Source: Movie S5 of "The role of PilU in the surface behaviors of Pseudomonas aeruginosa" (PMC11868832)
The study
The authors label type IV pili, the retractable filaments used for twitching over surfaces, and track single cells to compare wild type with a mutant lacking pilU, a homologue of the pilus retraction motor gene pilT.

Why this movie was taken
It is one example from a set on cell-cell contact. The strain is either WTm or ∆pilUm (unsure which); both carry an arabinose-inducible pilA-S99C plasmid for pilus labelling. Cells are on glass in a flow chamber at 30°C. Single panel, merged bright-field (grey) and fluorescence (green). Green is Alexa Fluor 488 C5-maleimide, which binds the cysteine-substituted pilin; the paper images both labelled pili and cell bodies by fluorescence. The supplement states one frame every 2 min for all four candidate movies; 46 frames, so about 90 min. No clock is printed. Scale bar 5 µm.

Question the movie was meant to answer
How do the position, orientation and movement of a surface-attached cell behave around contact with another cell?

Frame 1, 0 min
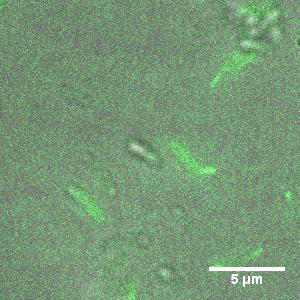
Pseudomonas aeruginosa is a rod-shaped bacterium that crawls over surfaces with type IV pili, filaments assembled from PilA pilin, usually at the cell poles. From other work, PilB drives extension and PilT drives retraction; a pilus that sticks and then shortens pulls the cell forward. PilU is a PilT homologue that needs PilT and, in Vibrio, raises the force of retraction [PMC6821130]. A neighbouring cell can add adhesion or obstruction, or give pili something else to pull on, so the experiment asks whether contact changes a cell's position, heading and movement. The maleimide dye marks cysteine-substituted pilin, including pilin held in the cell envelope, so signal alone does not prove an extended pilus.

At the start, one rod about 2 µm long shines near the centre, probably raised off the glass, and a small cluster lies apart from it. Faint outlines of other rods show that more cells are present but out of focus. Labelled pilin forms cell-sized patches roughly 3 µm long. The one beside the central rod ends in a bright hook, and the one beside the cluster tapers into a narrow tail about 1 µm long; both could be pilin-rich structures at a pole. The central rod carries little label and shows no clear contact yet. One frame cannot reveal motility, or whether PilU is present.

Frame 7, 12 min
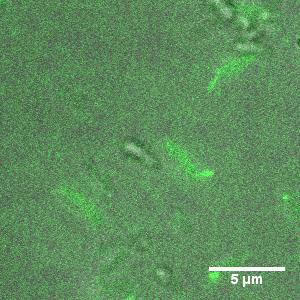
The central rod stays anchored and makes no clear approach to a neighbour. Its small displacement matches a drift shared by the hooked labelled patch and other objects, so this interval shows no net twitching. Brief pilus extension and retraction between frames would be missed.

The cluster is more dynamic: its cells rearrange, and by 8 min a rod occupies its outer edge and remains there. It may have crawled in, tilted into view or been displaced by neighbours; no resolved pilus shows which force moved it. Near the lower edge, an elongated labelled cell swings by roughly 20° between 0 and 2 min while staying in place, its middle hidden by the scale bar. One pole held while the other was dragged would do this, whether pili or flow supplied the pull.

More rods sharpen together around 6 min and then fade together, which is a focus change rather than arrival. In that sharper view a rod-shaped dark body lies under the hooked patch and under the other long labelled patch, so both are cells rather than pilin left on the glass. The hook and the cluster cell's narrow tail persist throughout.

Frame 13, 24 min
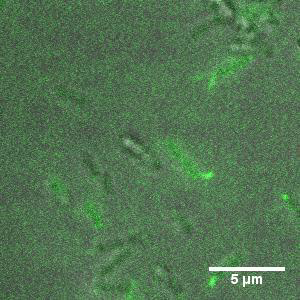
One labelled cell body becomes two, most likely daughters completing division. Under a continuous label nearly 4 µm long, the cell below and beside the central rod already shows two dark halves with a pale mid-cell gap at 14 min, so its septum was probably well advanced. Between 18 and 20 min the label also parts, and the centres of the two rods move from about 2.0 µm apart at 14 min to 2.5 µm at 20 min. This brief parting fits final cleavage releasing the daughters, although pilus retraction could help pull them apart. The lower daughter carries concentrated pilin at its outer pole at 20 min, a plausible pilus site, but no filament is resolved. The lower daughter then holds position, while from 22 min the upper one's inner end turns bright although flat neighbours stay dark: it is probably lifting that freshly made pole.

The hooked labelled cell and the labelled cell beside the cluster keep their places, and the latter keeps a pilin-rich tail about 1 µm long at its outer pole. The central rod and the unlabelled neighbours, including touching pairs, stay put as focus shifts, so contact produces no obvious crawling here.

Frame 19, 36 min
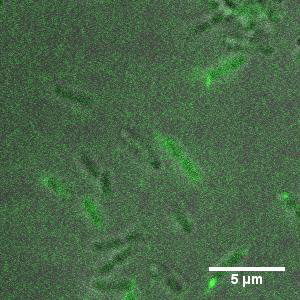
The long labelled cell beside the central rod loses the pilin-rich hook at its lower pole. The hook, about 1 µm long and present since the start, is gone by 26 min and does not return. What remains is a straight cell of about 4 µm, whose dark body shows a pale gap at mid-cell from 32 min, so it is probably dividing. A stuck pilus bundle that retracted, broke or came loose could explain the loss, as could a small attached cell leaving. Retraction, known elsewhere to take seconds, would fall between frames; the cell body makes no matching jump, so there is no sign of a productive pull. The labelled cell near the cluster keeps its bright pole, arguing against focus or bleaching alone, but its own tail shortens from about 1 µm to roughly 0.5 µm by 34 min, also without moving the cell.

The upper labelled daughter keeps its inner end raised, bright through 30 min, and lowers it again by about 34 min; its sister stays flat. The central rod fades at 34 min just as its neighbours sharpen, so it probably sits higher or tilts off the glass, perhaps with the nearby dark spot as its attached pole. The touching pairs hold position.

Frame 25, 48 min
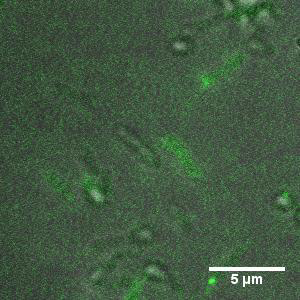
The lower labelled daughter turns mobile and tips up beside the unlabelled pair after about 20 min of holding still. At 42 and 44 min its inner end carries extra label reaching toward its sister, so the two appear to touch again. By 48 min it has left its old place and lies about 1.3 µm nearer the unlabelled pair as a compact bright body with a labelled pole at one end. Both unlabelled rods remain discernible next to it, so the raised cell is most likely the daughter, held by its pilin-rich pole with the other end lifted. Pilus pulling or loosened adhesion could each drive this; no filament is resolved.

Other cells lift too. From 38–40 min a compact bright body stands next to a labelled pole at the edge of the view, two cells in the group below brighten at one end at 42–46 min, and another body appears at the cluster's outer edge by 48 min. Focus also drifts, so the general fading is not departure. The central rod regains an outline over 3 µm long ending at the former dark spot, supporting one cell raised off the glass. The long labelled cell beside it stays put, its mid-cell gap clear at 38 min.

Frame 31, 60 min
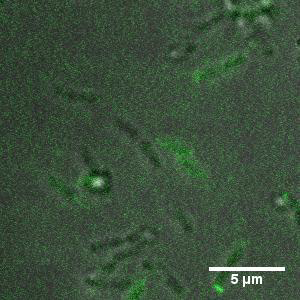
The lower labelled daughter stands up on its labelled pole. At 50–56 min it is a tilted cell with a dark labelled pole and a raised bright end, and both unlabelled rods lie beside it. By 58–60 min the bright end has swung nearly 1 µm and become round, while the label hardly moves, as expected if the labelled pole is the pivot. Pilus pulling, weakened adhesion or flow could each tip it; having neighbours within touching distance may matter too.

Three other cells show division. The central rod lies flat again by 54 min, about 4 µm long, as two halves separated by a gap, and they bend from about 13° to 20° out of line by 60 min. The long labelled cell concentrates pilin where its halves meet at 54–56 min, with the halves already offset sideways by about 0.6 µm. The labelled cell near the cluster shows two dark halves with a labelled band between them by 56 min. Such bands fit envelope pilin at a septum or at newly made poles.

That last cell pivots slightly, and a labelled extension at its outer pole points downward at 56 min, then fades. A pilus bundle is possible, but no translocation follows.

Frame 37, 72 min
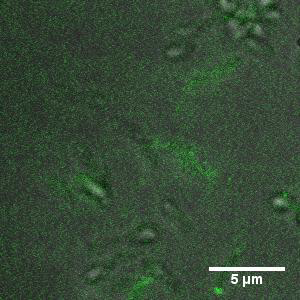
The daughters of the long labelled cell slide out of line. Their halves, already offset at 60 min, open into a wedge at 62–66 min, and by 70–72 min the pair spans nearly 5 µm with a clear kink. Growth against uneven adhesion probably levers them apart, though pilus pulling could look alike. From 68 min the upper daughter's inner pole carries faint label reaching about 0.8 µm beyond the dark body, far enough to touch the side of the central rod. Contact is therefore first seen through this pilin-rich extension, with defocus perhaps exaggerating it. The central rod's two halves stay end to end and show no obvious response.

The labelled cell near the cluster shifts slightly, under 1 µm, away from it while its neighbours hold still. From 68 min faint label extends from its leading pole, again downward, so a pilus bundle pulling it is plausible, but push or flow remains possible and no filament is resolved.

The upright labelled daughter gradually lowers: its bright body lengthens from round to oblong between 60 and 72 min while its labelled pole stays in place. It remains bright even when surface cells look dark, so it still tilts off the glass.

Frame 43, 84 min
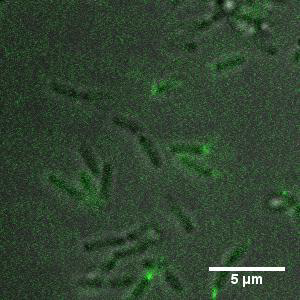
The labelled cell near the cluster splits, and one daughter leaves quickly. Its two halves, with a labelled band between them, still lie end to end at 74–76 min; between 78 and 80 min the daughter farther from the cluster moves roughly 1.3 µm while its sister barely shifts. It appears tilted at 80 min, with its rear end raised, then lies flatter by 84 min about 2.5 µm from where it began, pilin label concentrated at its leading pole. Faint label had extended from that pole just before it left. Pilus retraction after separation is plausible, but push-off or flow could contribute, and no filament is resolved.

The long cell's two daughters lie side by side at 74 min. The upper one's pilin-rich extension still bridges to the central rod, though its dark pole stops short. By 84 min the extension is gone and this daughter has backed off about 0.5 µm alongside its sister, its bright outer pole leading. The central rod's halves stay joined end to end but bend further, to nearly 40°.

The lowered labelled daughter lies flat by 76 min between its sister and the two unlabelled rods, which kept their places. From 78 min an unlabelled rod ahead of the travelling daughter raises its near pole.

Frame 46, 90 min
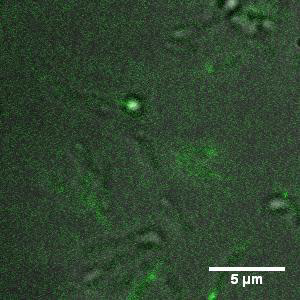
The labelled daughter that left the cluster keeps travelling toward a neighbour, then stands up on end. Between 84 and 88 min its body covers about 1.4 µm with its pilin-rich pole leading, while its sister stays put, and its leading pole closes from over 3 µm to about 2 µm from the raised pole of an unlabelled rod. Post-division push-off cannot easily sustain this so far from the sister, so pilus retraction now looks likelier, although flow dragging a loosely held cell remains possible. By 90 min the daughter is a compact, round, bright body. The label has moved much less than the rear end, so the cell has probably swung upright over its leading pole. Label still reaches toward the neighbour's pole, leaving about 1 µm or less between them. Pili touching the neighbour could have anchored or turned the cell, but neither contact nor a filament is resolved.

Among the touching unlabelled rods, the short labelled daughter's signal stretches about 1 µm outward, suggesting a shift or tilt, though defocus could exaggerate it. The other cells fade in place as focus moves above the glass; the central pair shows no clear movement. The strain remains undetermined.

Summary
*P. aeruginosa* can twitch by extending polar type IV pili, attaching them and retracting them. Retracting against a firmly attached cell body or a neighbour may need more force, where PilU is thought to help. Here most cells kept their places for 90 min, while division and changes in attachment caused most of the visible rearrangement. One labelled cell separated into daughters at 18–20 min, its septum visible by 14 min. The lower daughter moved beside an unlabelled pair, tipped up by 48 min, stood on its labelled pole at 60 min and lay flat again by 76 min. The long labelled cell beside the central rod lost a pilin-rich polar hook by 26 min, showed a mid-cell gap from 32 min and had two offset halves by 54 min. Its upper daughter reached the central rod with pilin-rich label at 68–74 min and later backed away. The labelled cell near the cluster had a septum by 56 min and parted at 78–80 min. One daughter travelled away, pilin-rich pole leading, and stood upright by 90 min. No single pilus was resolved, so the driving force remains inferred.

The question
The movie answers it partly. Touching cells mostly hold position and heading, so contact alone does not trigger visible movement. Two cells did change orientation close to neighbours: the lower labelled daughter rose beside an unlabelled pair at 48–60 min, and the travelling daughter rose at 90 min with label reaching to about 1 µm from a neighbour's pole. Both appear to pivot on a pilin-rich pole. These fit the paper's "touch-upright" category better than "touch-turn", but contact was not resolved at 90 min. In a third encounter, the upper labelled daughter's pilin-rich extension bridged to the central rod at 68–74 min, then the daughter withdrew about 0.5 µm by 84 min without an obvious response from the rod. Two-minute sampling, focus drift, few encounters and unknown strain prevent separating contact from pilus retraction, division or flow, or assigning a role to PilU.

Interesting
1. Sisters near the cluster behave differently: from 78 min one leaves while the other stays. Unequal pilus activity or adhesion could explain this; *P. aeruginosa* daughters are known to differ in c-di-GMP after division [PMC3861689], though that work concerned flagellar swimming. I am confident in the difference and fairly confident in the division. Test it with a membrane dye, a c-di-GMP reporter and many sister pairs, with and without pili.

2. Some cells change tilt without leaving: one labelled daughter rises and lies down (48–76 min), another cell stays upright from about 40 min, and the travelling daughter rises at 90 min. Probably one pole, often the pilin-rich one, holds while the other loosens. Flat neighbours in the same frames make this more than focus drift, but angles are unmeasured. Z-stacks or interference imaging, comparing pilus and flagellum mutants under controlled flow, would test it.

3. Pilin-rich structures at poles come and go without moving the body: the hook vanishes by 26 min and the cluster cell's tail shortens from about 1 to 0.5 µm by 34 min. They may be pilus bundles that retract unproductively, break or detach. Confidence is moderate, because filaments are unresolved and label fades overall through bleaching or dilution. Imaging every second or so, with relabelling and bleaching controls, would distinguish these.

